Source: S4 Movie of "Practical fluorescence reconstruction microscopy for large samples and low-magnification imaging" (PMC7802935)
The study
The authors train a convolutional neural network (U-Net) on matched transmitted-light and fluorescence images of cultured cells. The network then predicts a fluorescence image from a transmitted-light image alone, and the authors test such predictions on everyday cell biology analyses.

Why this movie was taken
It is the nuclear example in a set on human umbilical vein endothelial cells (HUVEC) stably expressing VE-cadherin:mCitrine, a label not described as shown here. Left panel: live cells in DIC, 20x objective. Second panel (green): ground truth, real fluorescence of the live nuclear dye NucBlue (Hoechst 33342). Third panel (red): nuclei predicted by the network from the DIC image. The caption lists only these three; the fourth panel appears to be the green and red overlay, where overlap looks yellow. Each panel is stated to be 890 µm wide. There are 4 frames, 20 min apart; the printed clock runs from 00:00 to 01:00, read as hours:minutes.

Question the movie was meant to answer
How do the predicted nuclei compare with the stained nuclei in the same field, in each frame over time?

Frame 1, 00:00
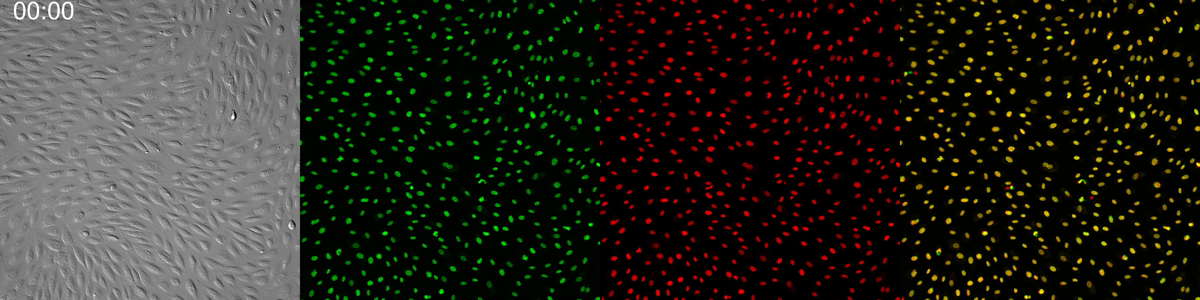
Human umbilical vein endothelial cells form a thin, crowded sheet here, as they would when lining a vessel, each flattened cell usually carrying one nucleus at its thickest part. With no flow mentioned, neighbours probably align through crowding and contact: the spindle-shaped cells run parallel in local patches whose direction turns across the field. DIC shows gaps poorly, but VE-cadherin and F-actin recordings of this same field show most neighbours joined, with small bare spaces, one beside a rounded cell at the margin.

NucBlue (Hoechst 33342) enters live cells and fluoresces on binding the DNA minor groove, so its signal reports DNA amount and compaction. DIC instead senses gradients in optical path, including those at nuclear edges and nucleoli. The experiment asks whether those cues suffice to locate nuclei and predict their stain.

At this first time point they mostly do: nearly all of the roughly 417 stained nuclei have a predicted partner within 9 µm. The close-up, which is prediction only, gives mainly separate ovals, with larger, dimmer ones that may belong to flatter, more spread cells. A few clumped or fragmented shapes could be touching nuclei or network errors. The stain outshines the prediction in some compact nuclei and in several bent or lobed nuclei of flat cells, so shape as well as chromatin condensation may mislead the network. The few rounded, refractile cells could be dividing or dying; one frame cannot tell.

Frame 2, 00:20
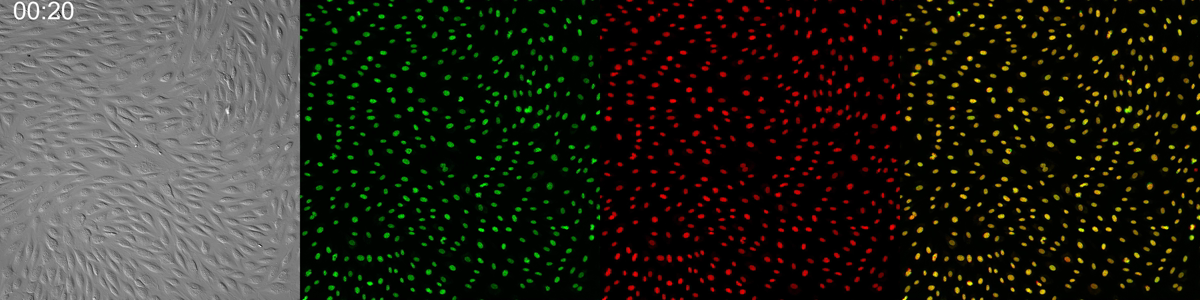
The endothelial cells crawl within a nearly closed sheet: in 20 minutes nuclei shift by about 11 µm at the median, some by more than 20, in differing directions and preferentially along their long axes, while the parallel patches persist. In VEGF-stimulated endothelium, small actin-driven protrusions at lateral junctions let neighbours move past each other while VE-cadherin contacts re-form (PMC5738342); something similar may act here.

One rounded cell at the margin flattens again. Its refractile outline is lost and its compact nucleus becomes larger and irregular; VE-cadherin:mCitrine, unusually weak in this cell, identifies it in both frames, and the bare space beside it fills. Rounding is therefore reversible here.

Prediction follows the stain through these moves. The clearest stain excesses fit compact cells: one sits on the persistent rounded, refractile cell, beside another nucleus and without recognisable daughters, and a stronger one on a newly compact nucleus whose DIC outline the printed clock partly hides. Their DNA is probably condensed, in mitosis or death. A bent nucleus whose stain exceeded its prediction has straightened and is better matched, so that mismatch was transient. Offset edges on some nuclei may reflect movement between DIC and stain exposures.

One prediction lacking stain disappears and another appears elsewhere, suggesting false detections. A touching pair of large nuclei persists in both signals; the VE-cadherin recording shows one outline around them, so this is most likely a binucleate cell.

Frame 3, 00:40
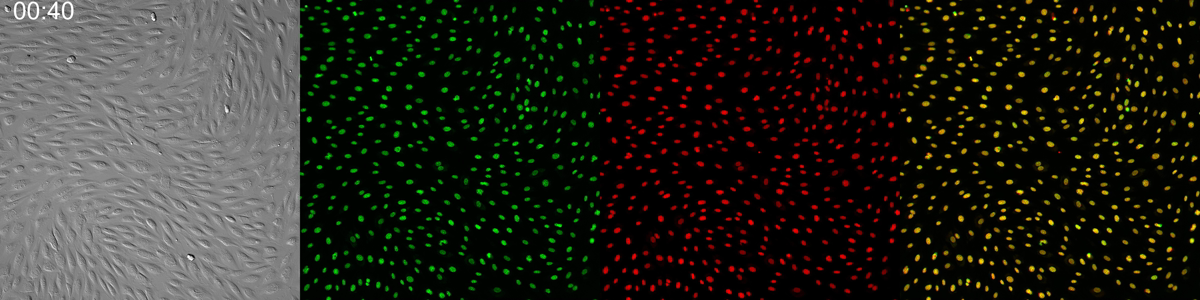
One endothelial cell has entered mitosis. A cell that was flat with a round, intact nucleus at 00:20 is now rounded and refractile, and its NucBlue has collapsed into a narrow, bright bar, as expected of a metaphase plate; a close-up recording of the same cell shows the plate plainly. In animal cells generally, such rounding follows loss of substrate adhesion and stiffening of the cortex (PMC7423972). The network predicts the bar at about its normal strength, so condensed chromatin need not defeat it.

Several other bodies have become refractile. One toward the lower edge has stain exceeding its prediction; a flat cell's nucleus about 40 µm away is gone, and VE-cadherin and F-actin are sparse at that spot, so that cell probably contracted there. The earlier stain-bright rounded cell still lacks recognisable daughters, and its fate remains open.

The flat cells keep crawling, and one notched nucleus travels about 30 µm while keeping its notch. Some neighbours slide in opposite directions, though more move together, so cells shuffle individually and in small groups rather than drifting as one sheet. The sheet is also opening: in the VE-cadherin and F-actin recordings of this field, a gap of over 1,000 µm² and smaller ones appear where DIC looks merely featureless.

Prediction otherwise tracks the stain. A new predicted speck without matching stain is too small for a typical nucleus here, so it is probably a false detection.

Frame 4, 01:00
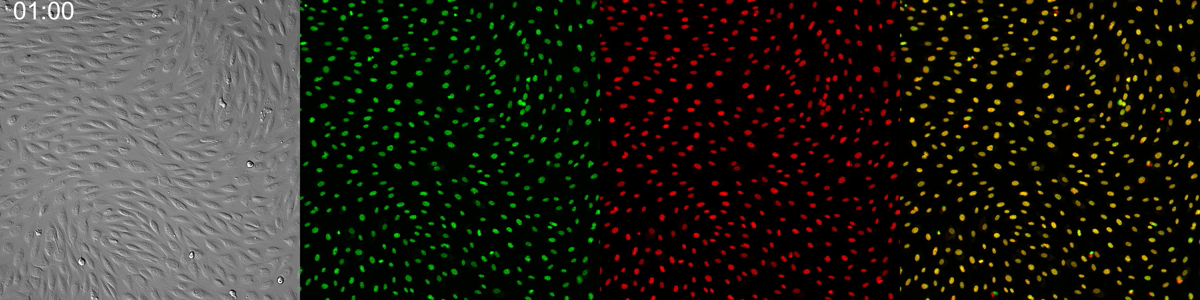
The mitotic cell seen at 00:40 has divided. Its rounded body has flattened back into the sheet and its chromatin bar has been replaced by two adjacent, unequal NucBlue masses; the close-up recording of the same cell shows the pair more clearly. Separation and respreading thus took no more than about 20 minutes. Prediction also gives two masses, with imperfect overlap.

Many more bodies are now refractile, about eleven against about six at 00:40. One lies exactly where a flat cell lay, and that cell's oval nucleus has become a short, bright bar that is predicted about normally, so it is probably another mitosis. A smaller body has a bright stain speck exceeding its prediction, fitting condensed DNA, perhaps in death. Two other cell-sized sites have broken into clusters of small vesicle-like bodies, which suggests apoptosis without proving it. The stain-bright rounded cell seen since 00:20, and probably from the start, persists without clear daughters, which leans toward death or slow mitosis.

The flat cells keep sliding by about 10 µm, and the curved meeting of differently aligned patches endures. VE-cadherin and F-actin recordings show that gaps remain and new ones have opened between flat cells.

Across the hour, prediction locates nearly all interphase-like nuclei. Rounded cells are less reliable, in both directions: some have excess stain, while at least two refractile bodies with dim stain are over-predicted.

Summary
The HUVEC form a confluent sheet of flat, spindle-shaped cells, aligned in patches whose direction turns across the field. The nuclei show continual shuffling: they shift by about 10 µm at the median every 20 minutes, some by 20 to 30 µm, mostly along their own long axes, without loss of the patches. Some neighbours slide in opposite directions, but more move together. DIC makes the sheet look closed; VE-cadherin and F-actin recordings of the same field show gaps opening by 00:40, the largest over 1,000 µm², and persisting or forming elsewhere at 01:00.

Some cells leave the flat state. One rounded cell respreads between 00:00 and 00:20. One flat cell rounds, forms a metaphase plate at 00:40 and has two chromatin masses at 01:00, a division. Refractile bodies rise from a few at the start to about six at 00:40 and eleven at 01:00. Vesicle-like clusters at 01:00 suggest death but do not prove it. A stain-bright rounded cell persists, probably throughout the hour, without clear daughters.

NucBlue reports DNA amount and compaction, whereas the network has only the optical-path gradients seen by DIC.

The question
The predicted nuclei coincide with the stained nuclei across nearly the whole sheet in all four frames: of just over 400 stained nuclei per frame, at least 99% have a predicted partner within 9 µm, and the typical offset is below 1 µm. Disagreements are scattered and go both ways. Stain exceeds prediction in some compact cells and in some bent or lobed nuclei, while prediction exceeds stain in at least two refractile bodies at 01:00. Some predictions lack stain and look false, including one that vanished by 00:20 and a speck at 00:40. The metaphase plate is predicted well, so condensation alone does not cause failure. Some edge offsets could come from movement between exposures.

The movie answers clearly for the position of ordinary nuclei, but only partly for shape, intensity and rare states, and one hour cannot show long-term stability.

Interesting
First, the cells move along their shared axes within lasting aligned patches. This could be active nematic behaviour, with junctions slipping or re-forming. I am fairly sure of the motion, but not of the mechanism, and opposed neighbours are not the commonest case. Tracking nuclei with VE-cadherin:mCitrine at shorter intervals, with and without myosin inhibition, would test it.

Second, refractile cells and gaps increase together over the hour. Mitosis explains at least one rounded cell, but death, settling cells, or stress from the dye or its excitation could explain others. In other cultured cells, Hoechst at 57 nM already slowed proliferation, although optimised illumination alone did not (PMC11468280). I am fairly sure of the increase, and unsure of the cause. Compare undyed and unexposed fields, using phospho-histone H3 and cleaved caspase-3.

Third, a touching pair of large nuclei stays together for the whole hour, and the VE-cadherin recording shows a single outline around both, so I am fairly confident that they share one cell. Whether this came from failed cytokinesis or fusion is a guess; following such cells from their last division would tell.

